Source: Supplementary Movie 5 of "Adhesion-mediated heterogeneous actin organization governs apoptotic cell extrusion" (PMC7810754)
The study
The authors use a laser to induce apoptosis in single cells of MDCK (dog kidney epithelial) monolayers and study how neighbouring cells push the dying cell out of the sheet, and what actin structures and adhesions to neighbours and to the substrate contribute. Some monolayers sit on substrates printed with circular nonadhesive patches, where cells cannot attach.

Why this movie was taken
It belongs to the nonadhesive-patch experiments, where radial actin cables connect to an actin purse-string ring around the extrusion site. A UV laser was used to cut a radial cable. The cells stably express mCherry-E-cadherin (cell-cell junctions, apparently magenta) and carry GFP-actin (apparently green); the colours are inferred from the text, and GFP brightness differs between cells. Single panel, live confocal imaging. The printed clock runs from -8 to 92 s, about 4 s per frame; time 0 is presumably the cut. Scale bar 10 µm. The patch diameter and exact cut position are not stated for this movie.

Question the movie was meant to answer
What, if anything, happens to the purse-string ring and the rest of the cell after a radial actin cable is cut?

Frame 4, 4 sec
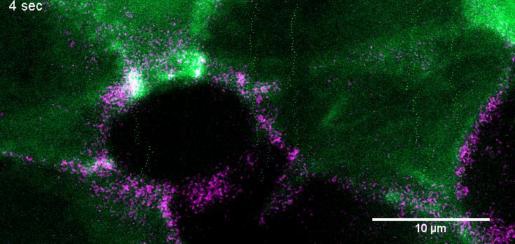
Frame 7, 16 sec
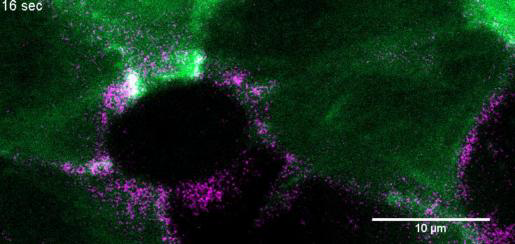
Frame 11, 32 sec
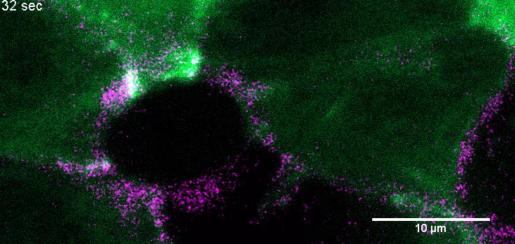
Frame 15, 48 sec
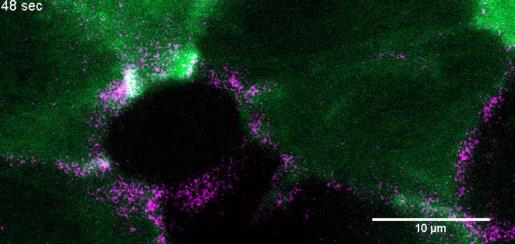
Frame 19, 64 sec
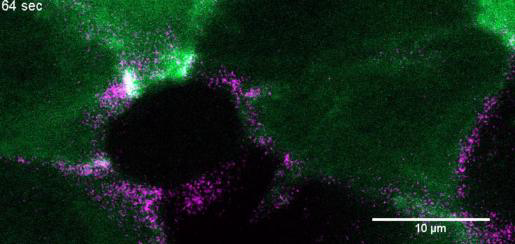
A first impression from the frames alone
The actin arc shortens from one end while staying bright, long after the local recoil has slowed. Seen: the end nearest the cut cell slides toward the far end, which moves much less, and the bright near-end block changes from upright to slanted. Earlier measurements gave about a quarter of the arc's length lost by 80 to 92 s. No break appears. Inference: this purse-string segment lies in a cell that was not struck, so it may be contracting against a weaker opponent, perhaps with a delayed active response. Passive shortening of a pre-stretched segment or simple rotation of the near-end block is also possible.

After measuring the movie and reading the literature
One ring segment shortens after others stop recoiling
In one movie, after a laser cut an actin cable beside a dying cell, the nearby ring edge recoiled for about 30 seconds and stopped, but a bright actin arc in a neighbouring cell that was not the target kept shortening for about 40 seconds more while the rim next to it stretched.

This is one arc in one cut ring. No second radial-cable cut, uncut ring at 4 s, z-stack or myosin marker was supplied, so repeatability and cause are untested.

A dying cell on a nonadhesive patch is ringed by an actin purse string, tied outward by radial cables. A cable was cut in the cell on the right. What does a bright arc in the upper neighbour do next?

It shortens mainly from its near end: 6.1 to 4.6 µm by one measure, 5.6 to 4.3 by another. The near end slides about 2 µm and the far end about 0.5, without stage drift. The near end moves at about 23-26 nm/s until 72 s, then slows to 11. Its block slants because the rim side moves at once and the inner side waits about 16 s. "Staying bright" holds only for the near-saturated peak; total arc signal above the cell body falls by a third.

The rest of the right rim behaves differently. An E-cadherin patch moves left with the arc end for 32 s, then stops. After 44 s, five overlapping landmark windows, each tracked with three templates, all separate from the arc end at 18-28 nm/s (15 of 15). The rim next to the arc lengthens by about 30%. So late shortening is matched by stretching next door, not by further recoil on the right.

Uniform relaxation does not predict this: the released end should travel furthest. An unequal tug-of-war does. But some measurements limit the story. A bottom rim segment also lengthens, from the start, so stretching is not unique to the arc's neighbour. The bottom-left junction shows a slow decelerating shift, as spreading recoil would. An exponential fits the arc end no worse than a line. The arc does not concentrate GFP.

Whether myosin is doing new work, or old strain relaxes against a softened neighbour, cannot be told. The struck cell loses almost half its GFP within seconds, so wounding could weaken the rim or signal to the arc. Tilt is possible, since the paper's model suspends the ring above the substrate. Uncut Movie 4 shifts only 0.4-0.7 µm per 6 min, too sparse to exclude short pulses.

The paper reports the recoil and treats radial cables as a resistance; Supplementary Fig. 8 was unavailable. Unequal rings and slow late fibre retraction are known. What remains is a small, well-measured two-stage response in one ring.

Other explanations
1. Stored strain in the arc relaxing as its neighbour softens (about 20%; same movement, different force). For: strip GFP falls from 86 to 24 and struck-cell GFP from 71 to 38 by 4 s. Against: near-constant rate for 72 s, though a slow exponential fits too. Part of the strip's fall may be bleaching or less blur from the departing block.
2. Tilt or movement out of plane (about 15%). For: block rotates, arc signal falls 35%, the paper's model suspends the ring above the substrate. Against: sharp edges; the upper cell boundary barely moves above y=34 px. No z-stack.
3. Wound signal from the struck cell (about 15%, overlaps the main reading). For: rapid GFP loss suggests more damage than a cable cut; calcium bursts contract Drosophila cells within a minute (PMC6893293). Against: rim side has no delay; no reporter.
4. Slow viscoelastic spread of recoil through the ring (about 15%). For: bottom-left junction moves about 20 px, decelerating, and the left spot to bottom-left junction distance shortens mainly early, 7.35 to 6.53 µm. Against: needs unequal properties to explain lengthening segments.
5. Drift, threshold or tracking artefact (<3%): checks.
Probabilities overlap and do not sum to one.

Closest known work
Nearest is PMC7810754 (opened): same movie, same recoil and the idea that radial cables resist the ring. Left as new: in this ring, one arc keeps shortening after the right rim stops, while adjoining rim lengthens.
PMC12341579 (opened, passages): unequal contractile clusters in MDCK wound rings; the ring is cut, not its radial anchor.
PMC4309897 (opened, passages): nonadhesive gap rings fluctuate and relax when their edge bundle is cut.
PMC4559901 (opened, passages): cut stress fibres; those still retracting above 10 nm/s at 80 s were excluded as depolymerising. The arc's final 11 nm/s is near that limit.
PMC6893293 (opened, passages): calcium-triggered contraction, relevant to a rival.
PMC5665469 (opened, passages): force of zebrafish extrusion rings; no radial cut seen.

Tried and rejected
Dropped: centroid distance between thresholded blocks, which wandered and rose early to 60.7 px before falling; fixed intensity boxes, which the block leaves (replaced); bright-dim cell boundary as a rate measure, too noisy; lower hole-edge thresholding, failed; an edge loop that failed on a bounds error (redone). Spike and middle E-cadherin windows give uncertain early rates. Movies 6 and 7 could not act as controls: arrows over the actin and 3 min sampling. Searches found no delayed or segmental response to a radial-cable cut.

